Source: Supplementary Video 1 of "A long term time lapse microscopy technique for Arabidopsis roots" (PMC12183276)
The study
The authors adapt an add-on light sheet microscope (Mizar TILT) to long-term imaging of living Arabidopsis roots, with a new way of mounting seedlings between a gel blanket and a coverslip, and a macro that moves the stage to follow the growing root tip.

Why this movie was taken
It is the demonstration of the method on a root injured with a 2-photon laser, in a region running across the root, before filming. One root is shown in a median optical section. Red is 35S:H2B-RFP (histone fusion, nuclei); cyan is WOX5:erCFP (ER-targeted reporter of WOX5, a marker of the quiescent center, QC); yellow is PET111 (called YFP in the text and GFP in the captions; generally used as a columella marker, though the paper does not say so). Full stacks with 1.5 µm slices were taken every 10 min for 24 h; the printed clock runs from 00:00:00, immediately after ablation, to 24:00:00. The paper's processing includes registration, so apparent position is not a measure of growth. No scale bar.

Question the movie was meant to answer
Can an injured root be followed continuously for 24 h, and what happens to the cells and the reporter signals over that time?

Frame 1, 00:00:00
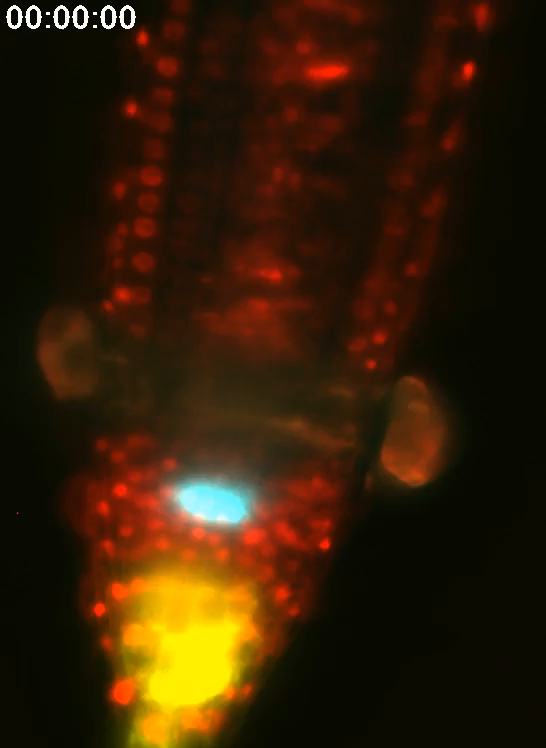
The Arabidopsis root tip grows from a stem-cell niche in which the quiescent center (QC), a few rarely dividing cells, keeps the surrounding initials undifferentiated. The initials shootward of it feed files of epidermis, ground tissue and stele; those rootward feed the columella, the gravity-sensing core of the cap. From other work, auxin arriving through the stele peaks around the QC and helps maintain WOX5 there, and roots can rebuild a niche after losing cells.

Here the laser has cut across the root just shootward of the QC, probably disrupting the auxin route and the link between niche and proximal meristem. H2B-RFP nuclei line the files above and crowd the tip below, but are missing from the band between, which keeps only a dull, broad-spectrum glow. Cell death is the likely cause, although bleaching could contribute. The similarly glowing bulges at both ends of the band are probably material expelled from burst cells.

The niche and cap still look intact: WOX5 marks one compact QC group, and PET111 is strongest in the distal columella, separated from the QC by a PET111-poor zone of nuclei, probably columella initials and their youngest daughters. The test is whether these identities persist, or are re-established above the wound.

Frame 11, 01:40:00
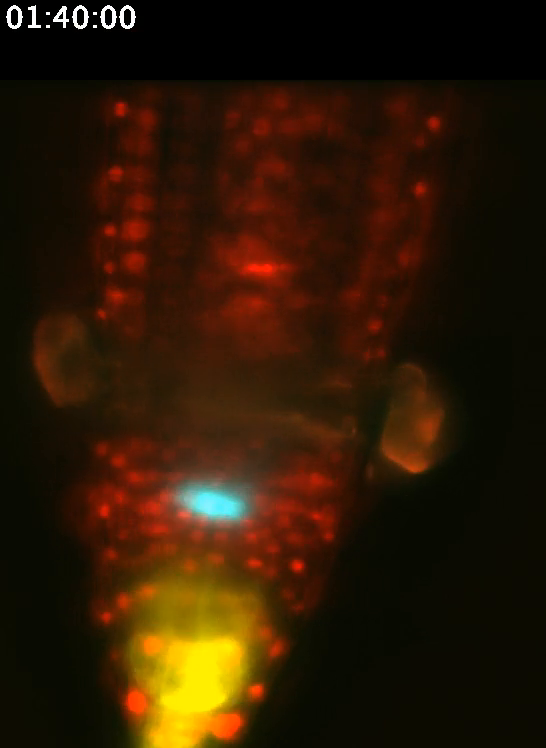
The root is still in its early response to the injury, and the damage has stayed contained: the band across it remains free of H2B-RFP nuclei, its edges hold, and the nuclei just shootward do not fill it. In the outer file bordering the wound, the last four nuclei keep nearly the same spacing, so these cells have neither divided nor elongated measurably. The persistent gap fits cell death better than bleaching alone, though 100 minutes is short for H2B-RFP to recover.

The QC keeps its identity despite the cut, with WOX5 in one compact group and none above the wound. Its core is too bright for the display to show a change, but the total signal falls by about a third, mostly in the first 30 minutes and again near 01:30. The expelled material fades by a similar share, so bleaching or focus is as likely as lower expression.

The proximal columella tiers become dimmer in PET111, mostly by 50 minutes, while the distal columella remains saturated. Changed reporter activity is possible, but bleaching or a focal shift is equally plausible, so this is not yet evidence of lost columella fate.

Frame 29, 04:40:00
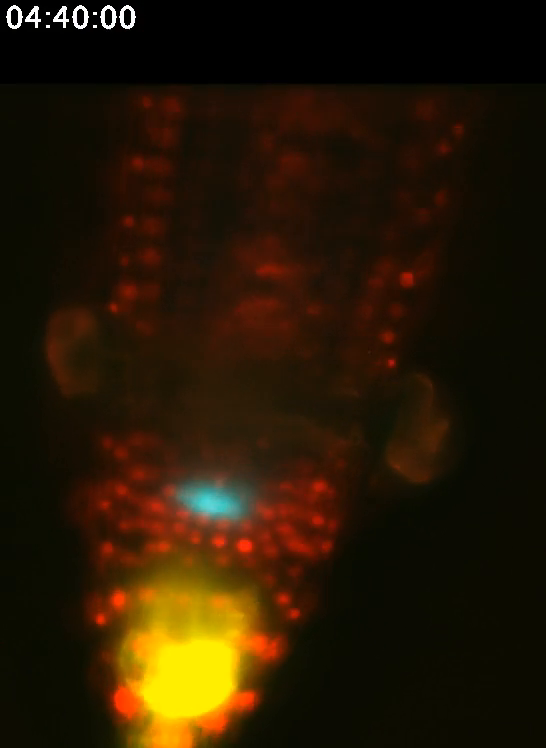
The root is holding its pre-injury organisation, with no sign of regeneration yet. The band stays free of H2B-RFP nuclei after 4 h 40 min, with the same nuclei bordering it, which strengthens the case for cell death. No neighbours have visibly divided or expanded into the gap.

The QC keeps WOX5 in one compact group, but the signal goes on weakening: its total falls to about half of the starting level by 04:40, and even the bright core drops below saturation after about 03:10. Reduced auxin delivery across the cut could be lowering WOX5 expression. However, the expelled material and the nuclei shootward of the wound also fade, so bleaching or a change in illumination or focus could explain it. No clear WOX5 appears above the wound.

Just rootward of the QC, probable columella initials and daughters remain in orderly tiers. Some nuclei brighten, but no division is resolved. The PET111 boundary keeps its distance from the QC and the dimmer proximal tiers have not declined clearly further, so stem cells there are not visibly differentiating, as would be expected if QC function had failed.

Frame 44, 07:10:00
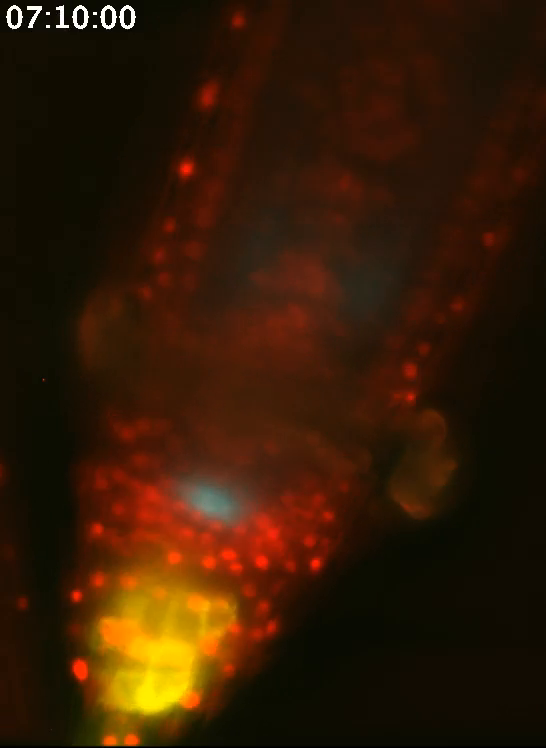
The root shows its first possible sign of regeneration: faint, diffuse WOX5 signal appears shootward of the wound just after 05:00, in two patches flanking the central stele nuclei. It is clear by 06:00 and about doubles from its starting level by 07:10. Auxin dammed above the cut could be switching WOX5 on there; in other work, stele cells replace a QC that has been ablated (PMC10685261). Autofluorescence or a changed optical section remain possible, so this is not yet a new QC.

The old QC meanwhile loses about half of its WOX5 brightness, mostly in the hour after 05:50, but keeps its compact shape. Neighbouring H2B-RFP nuclei do not fade with it, so general dimming is a weaker explanation than before and reduced auxin supply more plausible, although CFP could bleach separately.

The distal columella also loses PET111 brightness, and individual cells become visible. The PET111 boundary nearly keeps its distance from the QC, so stem-cell differentiation is still not evident. Tip and shootward tissue pivot together by roughly 10°, arguing against bending at the wound, which still lacks clear nuclei.

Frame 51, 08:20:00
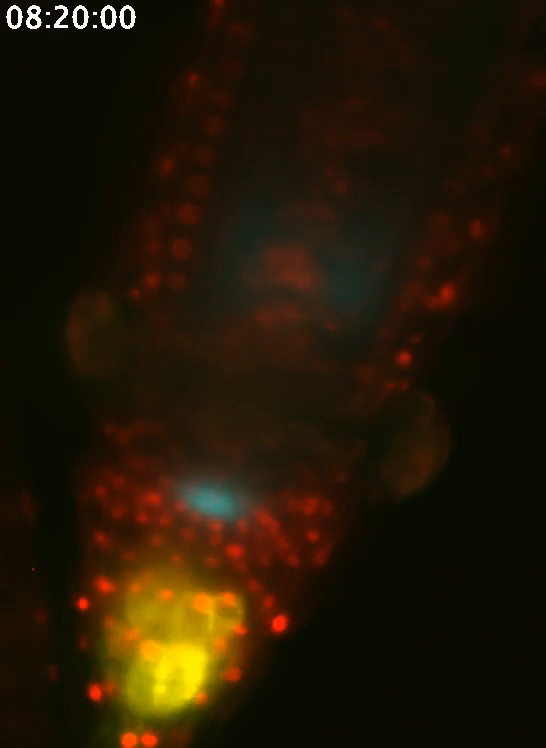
The stele shootward of the wound is increasingly likely to be switching on WOX5. The two patches flanking the central nuclei persist and sharpen, most clearly the one on the side away from the leading outer file, which is already stronger by 08:10. In a median section, paired patches could be the two sides of a ring in the outer stele, probably where auxin accumulates above the cut. They lie a little back from the wound edge and remain diffuse, so cells there may be gaining competence for a niche without yet forming a compact QC.

The old QC keeps its shape and has stopped dimming: its WOX5 signal fluctuates around one level from 07:10 to 08:20, at roughly half of its earlier brightness. It stands out more at 08:20 mainly because the surrounding H2B-RFP haze drops. Different nuclei come into view in the same frame, so a changed section or illumination may contribute.

PET111 likewise fluctuates, brightening near 08:00 then dimming, so the earlier loss was not sustained. Its boundary with the stem-cell region holds, and the wound gains no clear nuclei.

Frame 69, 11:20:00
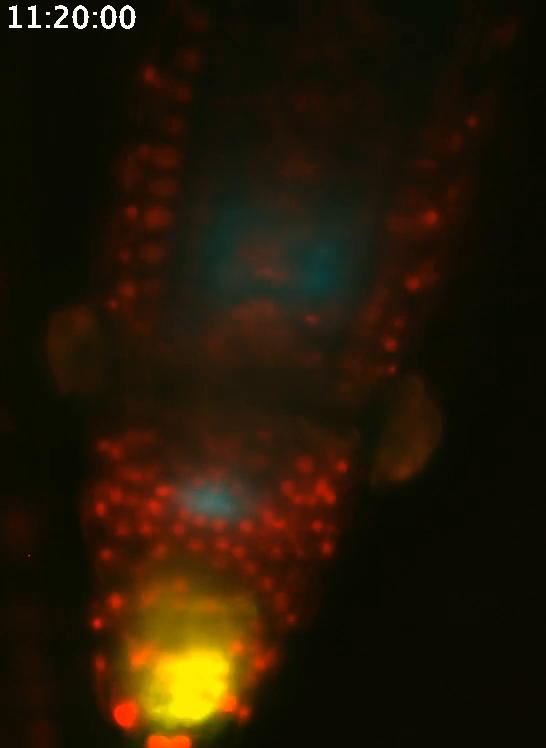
The root now has two WOX5 domains moving in opposite directions. Shootward of the wound, the paired patches strengthen by about half through the interval, especially the one away from the leading outer file, and they still flank the central stele nuclei. Their persistence makes a chance change of section less likely and favours real reporter induction, probably driven by auxin trapped above the cut. The cells remain a broad domain set back from the wound edge, so they have not yet condensed into a new QC.

The old QC brightens briefly, peaks around 09:00 to 09:10 and then dims, keeping its place but looking less crisp by 11:20. Bleaching alone would not brighten the upper domain, so reduced auxin supply with turnover of existing CFP is plausible, though a local focus difference could contribute.

The isolated tip is still expanding: the proximal columella tiers now sit about 8% farther from the QC than at the start, with the PET111 boundary moving alongside them. Shootward, outer-file nuclei near the wound keep their spacing while those farther away spread apart. The wound gains no clear nuclei, so regeneration so far appears as altered gene expression rather than refilling of the gap.

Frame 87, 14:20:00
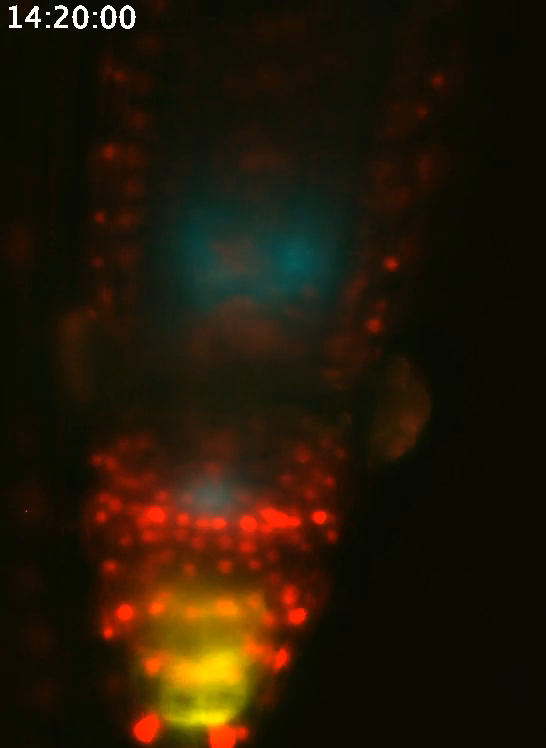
The stele shootward of the wound is still building its WOX5 response. Both patches flanking the central nuclei strengthen through the three hours, and weaker signal now links them on the side facing the cut. The patch away from the leading outer file rivals or exceeds the old QC. Such a slow, sustained rise fits transcription with accumulation of a stable ER-CFP, probably sustained by auxin trapped above the cut. The domain remains broad, set back behind a dull, WOX5-poor dome at the wound edge that may be damaged stele, so a compact new QC has not yet formed.

The old QC keeps its place but is weak and diffuse, dipping and partly recovering rather than disappearing. Its identity could be fading without shootward auxin, though optical fluctuations limit that reading.

H2B-RFP brightens in a transverse row of nuclei just below the QC at 14:20. Its sudden appearance across several tissues suggests uneven illumination, not synchronized division. The columella tiers and PET111 boundary have drifted to about 13% farther from the QC than at the start, so the cap tissue grows without losing its order. The wound still gains no clear nuclei.

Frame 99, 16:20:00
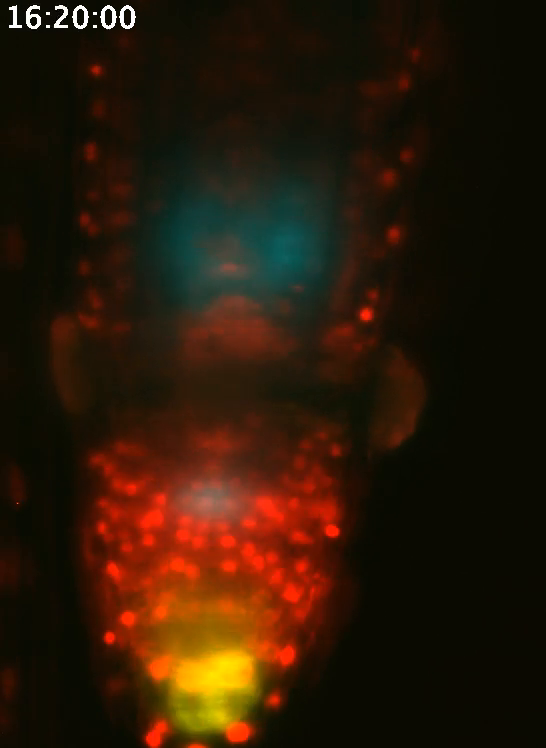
The stele shootward of the wound keeps building its WOX5 response, but more slowly: both patches gain only slightly over these two hours, within sizeable fluctuations. The patch nearer the leading outer file narrows the difference yet remains the weaker one. The two stay diffuse, with a dimmer centre between them. This fits cells around the outer stele acquiring similar WOX5 activity, probably under sustained auxin, without resolving into a compact niche at the wound edge. The dull dome there stands out more clearly but stays WOX5-poor and lacks distinct nuclei, as expected of damaged stele.

The old QC remains weakly WOX5-positive with no sustained further loss, so residual expression or long-lived ER-CFP persists there.

Between the QC and the wound, a midline group of H2B-RFP nuclei becomes distinct by 15:00, so some cells shootward of the QC probably survived the laser. Below them, the bright row of nuclei disappears, returns and gives way to other bright regions, which supports uneven illumination or section changes over synchronized division. The columella tiers keep their order as they drift slowly away from the QC, and the wound band itself gains no clear nuclei.

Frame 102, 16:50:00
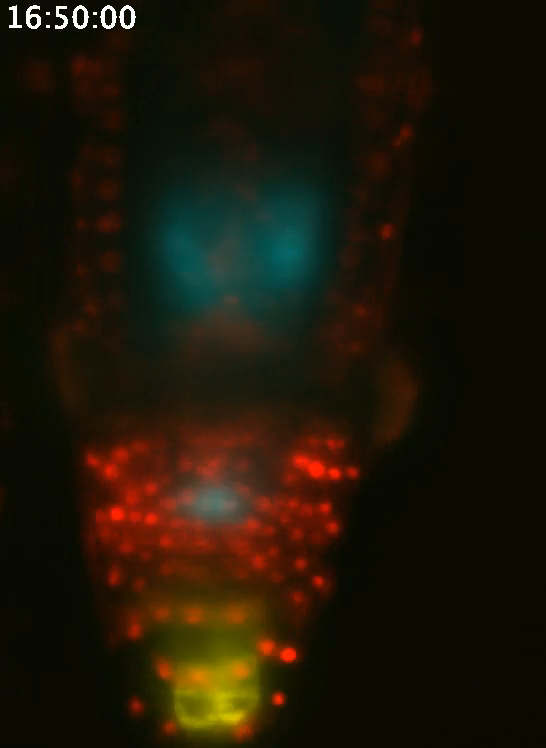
The root probably changed little in these 30 minutes. Its two WOX5 domains both persist, and most of the difference arrives in one 10-minute step to 16:50. WOX5 sharpens in both domains as PET111 and shootward H2B-RFP dim, which points to a shifted section or altered illumination rather than coordinated gene regulation.

The new view is still informative. Above the cut, WOX5 resolves into two lobes on either side of a dimmer stele core, the one beside the larger bulge of expelled material still about a quarter brighter. The other slants toward the dull dome at the wound edge. This supports a ring- or cup-shaped domain around the outer stele, still without a compact new QC.

The old QC appears compact again and slightly brighter, but it stays in the range of the last few hours, less than half of its level just after the cut. Its sharper look is probably optical and does not undo the earlier fading.

The columella keeps orderly tiers, with rows of nuclei now distinct within the PET111 domain. Around the QC, H2B-RFP flares by 16:40 and subsides by 16:50, too briefly to indicate division. The wound gains no clear nuclei.

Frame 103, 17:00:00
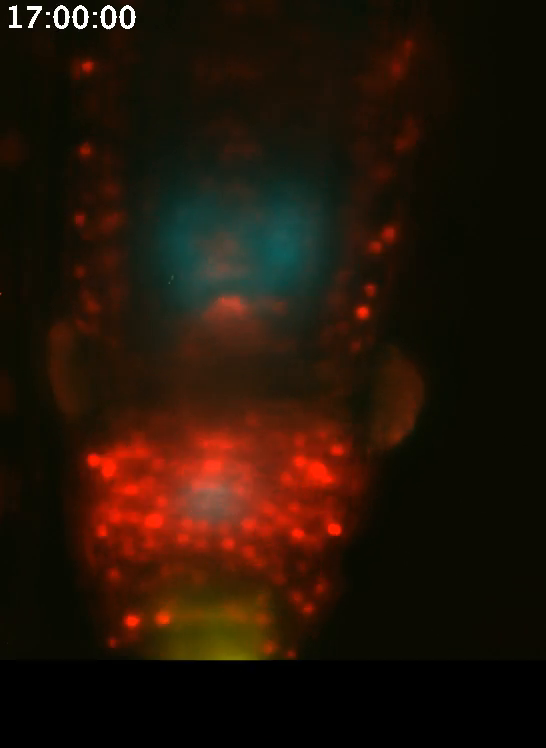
The root probably has not changed its state in these 10 minutes; a different optical section seems to have come into view. H2B-RFP brightens throughout the meristem below the wound and different outer-file nuclei appear above it, too abruptly and widely for division or new histone synthesis.

Both WOX5 domains stay in place. The paired lobes above the cut still flank the stele core but look softer, and the old QC blurs into the brighter nuclear haze, so its crispness at 16:50 was partly optical and neither domain has measurably lost identity.

The dome at the wound edge glows more, especially at its shootward tip. This could be surviving stele nuclei or autofluorescent damaged tissue, and it remains WOX5-poor. The wound itself gains no clear nuclei.

The distal columella has left the imaged field, so its missing PET111 is not lost fate; the proximal tiers keep their distance from the QC.

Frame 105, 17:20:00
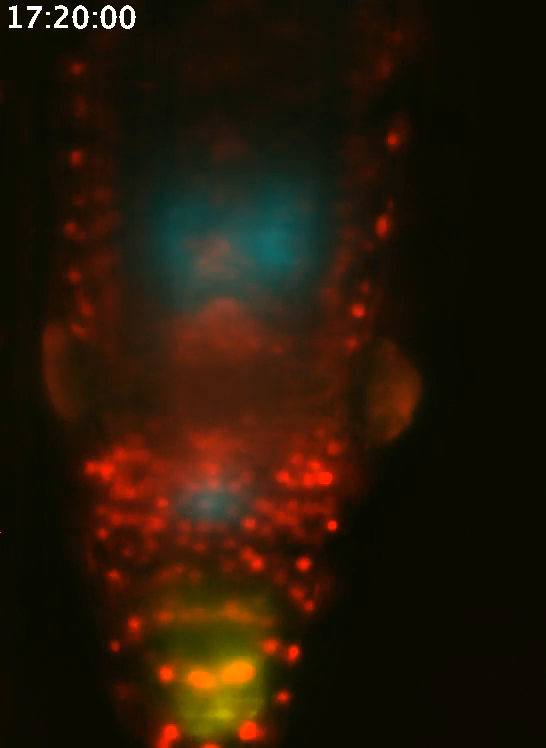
The root keeps its two-domain state, and the return of the distal columella shows that its cap identity was never lost. PET111 is very bright there at 17:10 and weaker by 17:20, too quick a swing to read as reporter turnover. The dimmer view resolves two large, side-by-side H2B-RFP nuclei in one columella tier. They already lie within the bright area at 17:10, so they are probably neighbouring columella cells rather than products of a new division.

WOX5 persists in both lobes above the cut, still flanking the stele core, and the old QC looks distinct again as the surrounding H2B-RFP flare subsides. That reversal confirms the flare was optical and that the QC group retains its signal.

The dome at the wound edge dims and then glows evenly, without resolved nuclei or WOX5, which favours autofluorescent damaged stele over the surviving nuclei I considered at 17:00. The wound remains unfilled.

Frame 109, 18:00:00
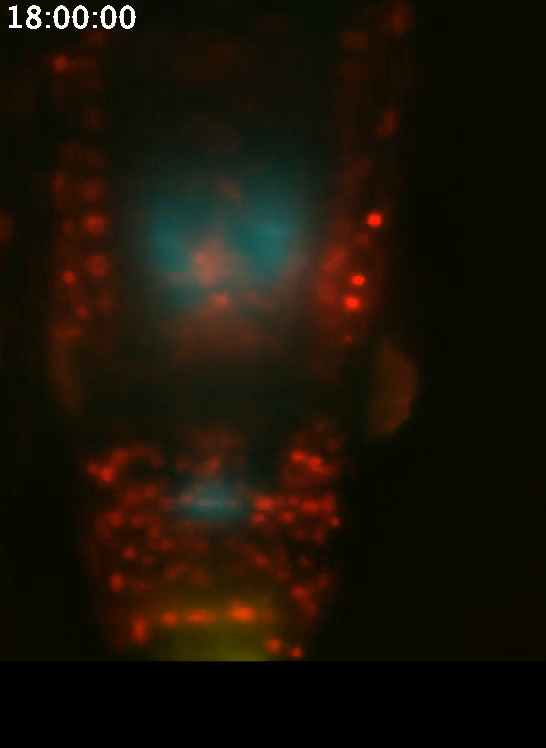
The root keeps its two-domain organisation, and most of this interval's change probably comes from a shifted optical section. H2B-RFP and distal PET111 flare until 17:40 and fall together by 17:50, and the distal columella then leaves the field at 18:00.

The newer section does resolve the old QC better. A short transverse row of small nuclei lies within its WOX5 signal at 17:50 and 18:00, so the reporter still coincides with an organised tier of nucleated cells rather than residual CFP in debris. Whether WOX5 is still being transcribed there remains open.

Above the cut, the WOX5 lobes still flank the stele core, with no compact QC. Nucleus-like spots sharpen in that core and reach the dome's shootward tip as its even glow weakens. Some stele cells may therefore survive closer to the wound than I inferred at 17:20, when I favoured damaged tissue throughout the dome. The wound band stays unfilled, and the proximal columella keeps its orderly row of nuclei.

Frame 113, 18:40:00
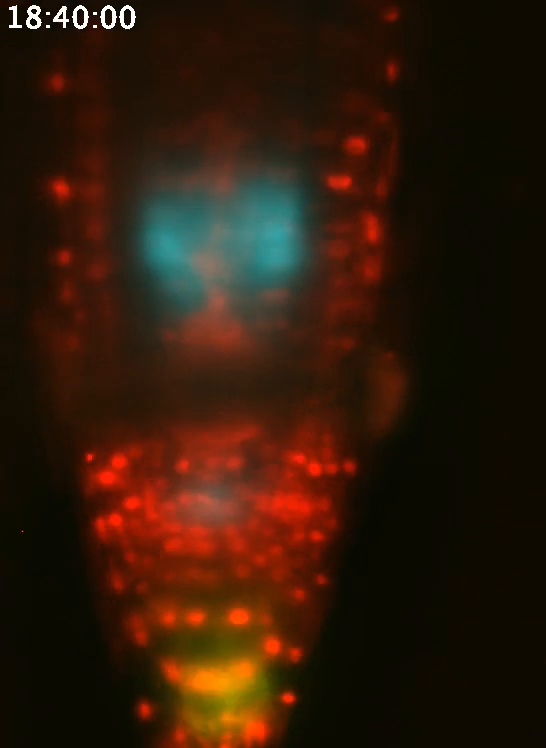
The stele above the cut keeps its strong WOX5 domain, now clearly brighter than the old QC. The lobes rise only gradually until 18:20, then brighten by roughly 40 to 50% in one 10-minute step and stay bright at 18:40. An ER-CFP reporter should not accumulate that abruptly, and different nuclei come into view along the outer files at the same step, so a better-placed section probably reveals signal built up over hours. The lobes now have firmer outer limits, and one slants toward the midline just above the dome. The core between them carries nucleus-like spots and is dimmer, but it is not free of WOX5: its signal is about three quarters of that in the lobes. This fits a ring or cup of outer-stele cells, blurred across the midline, but not yet a compact QC at the wound edge.

The old QC retains diffuse WOX5. The nuclear row seen within it at 18:00 gives way to other nuclei along its shootward side, again suggesting a different section. Its paler look at 18:40 coincides with a broad H2B-RFP flare, so it does not show lost identity.

The distal columella re-enters the field still PET111-positive, its tiers intact, and the wound stays unfilled.

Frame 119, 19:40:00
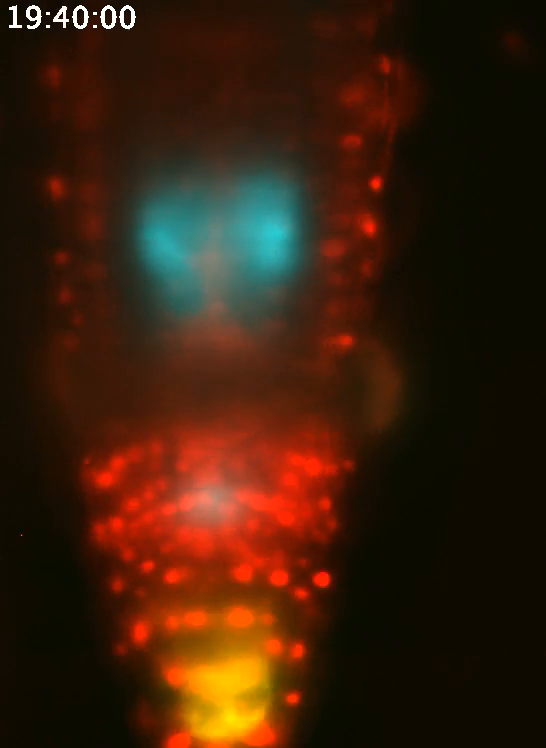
The stele above the cut continues to gain WOX5 signal, by about a fifth to a quarter over the hour, mostly in the first 30 minutes. The lobe away from the expelled material rises smoothly and then levels off. The lobe beside that material is brighter but flickers, peaking at 19:20. Continued ER-CFP accumulation under trapped auxin is plausible, but the flicker prevents a firm rate. The lobes still stand out from a dimmer core without reaching the wound edge, so no compact QC has formed after almost 20 hours. The dome's glow softens, leaving cell survival there unresolved.

The old QC keeps WOX5 in place, and its signal also rises steadily, by more than half. H2B-RFP in the tip brightens over the same hour, so better illumination or focus is as likely as renewed transcription.

Rootward, a transverse row of large nuclei stands out at 19:40 where only faint tiers lay ten minutes earlier. A section or illumination change explains this better than synchronized division. The row remains largely PET111-poor, just shootward of the PET111 boundary, so the cap's zonation holds despite brighter distal PET111. The wound stays unfilled.

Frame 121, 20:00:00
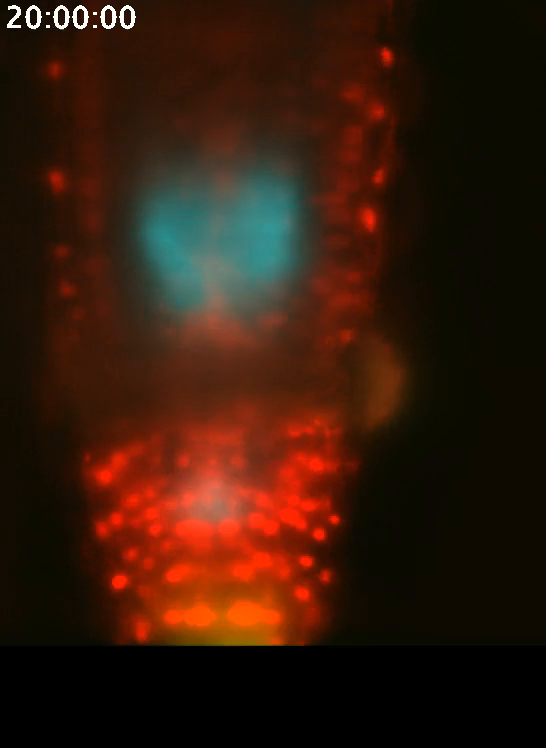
The root most likely keeps the same two-domain state, and the changes over these 20 minutes fit a shifting section better than new cell behaviour. Above the cut, both WOX5 lobes dim, most in the one beside the expelled material, but they keep their extent around the stele core. The core dims least, so the domain looks more even. Stable ER-CFP should not be lost that fast, so WOX5 is probably not being switched off. The lobe's brightness at 19:40 was therefore partly optical.

The old QC retains diffuse WOX5. By 20:00 a row of large H2B-RFP nuclei stands out along its rootward side, in the position expected of columella initials. Two further tiers follow at regular spacing, the same two seen at 19:40, so the cap's layering persists with no sign of an added tier. The distal columella leaves the field, so its PET111 cannot be judged.

Small nuclei emerge at the rootward wound margin beside the expelled material, faint at 19:50 and clearer at 20:00. They could be surviving outer cells newly in section; migration or division into the gap is not shown.

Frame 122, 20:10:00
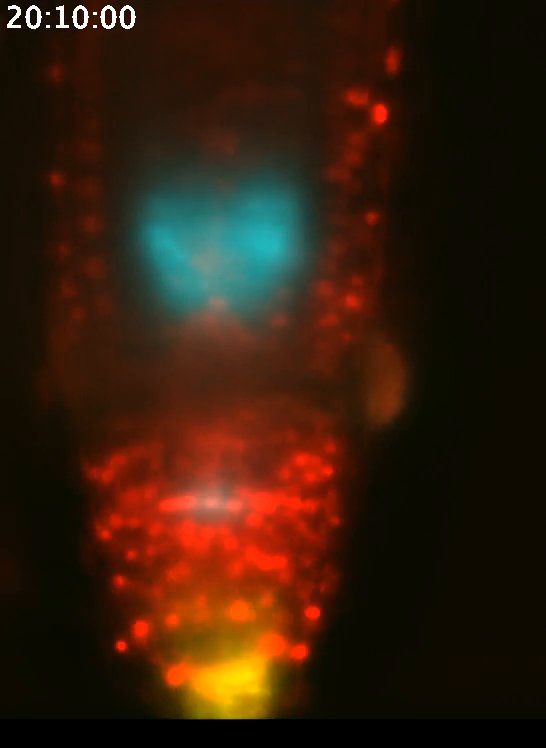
The root most likely keeps its two-domain state, with another optical section coming into view: H2B-RFP nuclei change together in the outer files, around the QC and in the cap, too widely for ten minutes of division.

Both WOX5 lobes regain brightness with nearly unchanged outlines, supporting the view that their dimming at 20:00 was optical rather than loss of expression. The core between them recovers too and holds about four fifths of the lobes' signal, continuous toward the dome. The domain may therefore be cup-shaped, but its cells have not formed a compact QC.

At the old QC, a transverse row of nuclei now crosses the WOX5 signal and extends beyond it on both sides, so QC cells and neighbouring initials probably still share an ordered tier, as glimpsed at 18:00.

The distal columella re-enters the field strongly PET111-positive, its identity intact. The small nuclei at the rootward wound margin are less distinct, so they give no evidence of cells entering the gap, which stays unfilled.

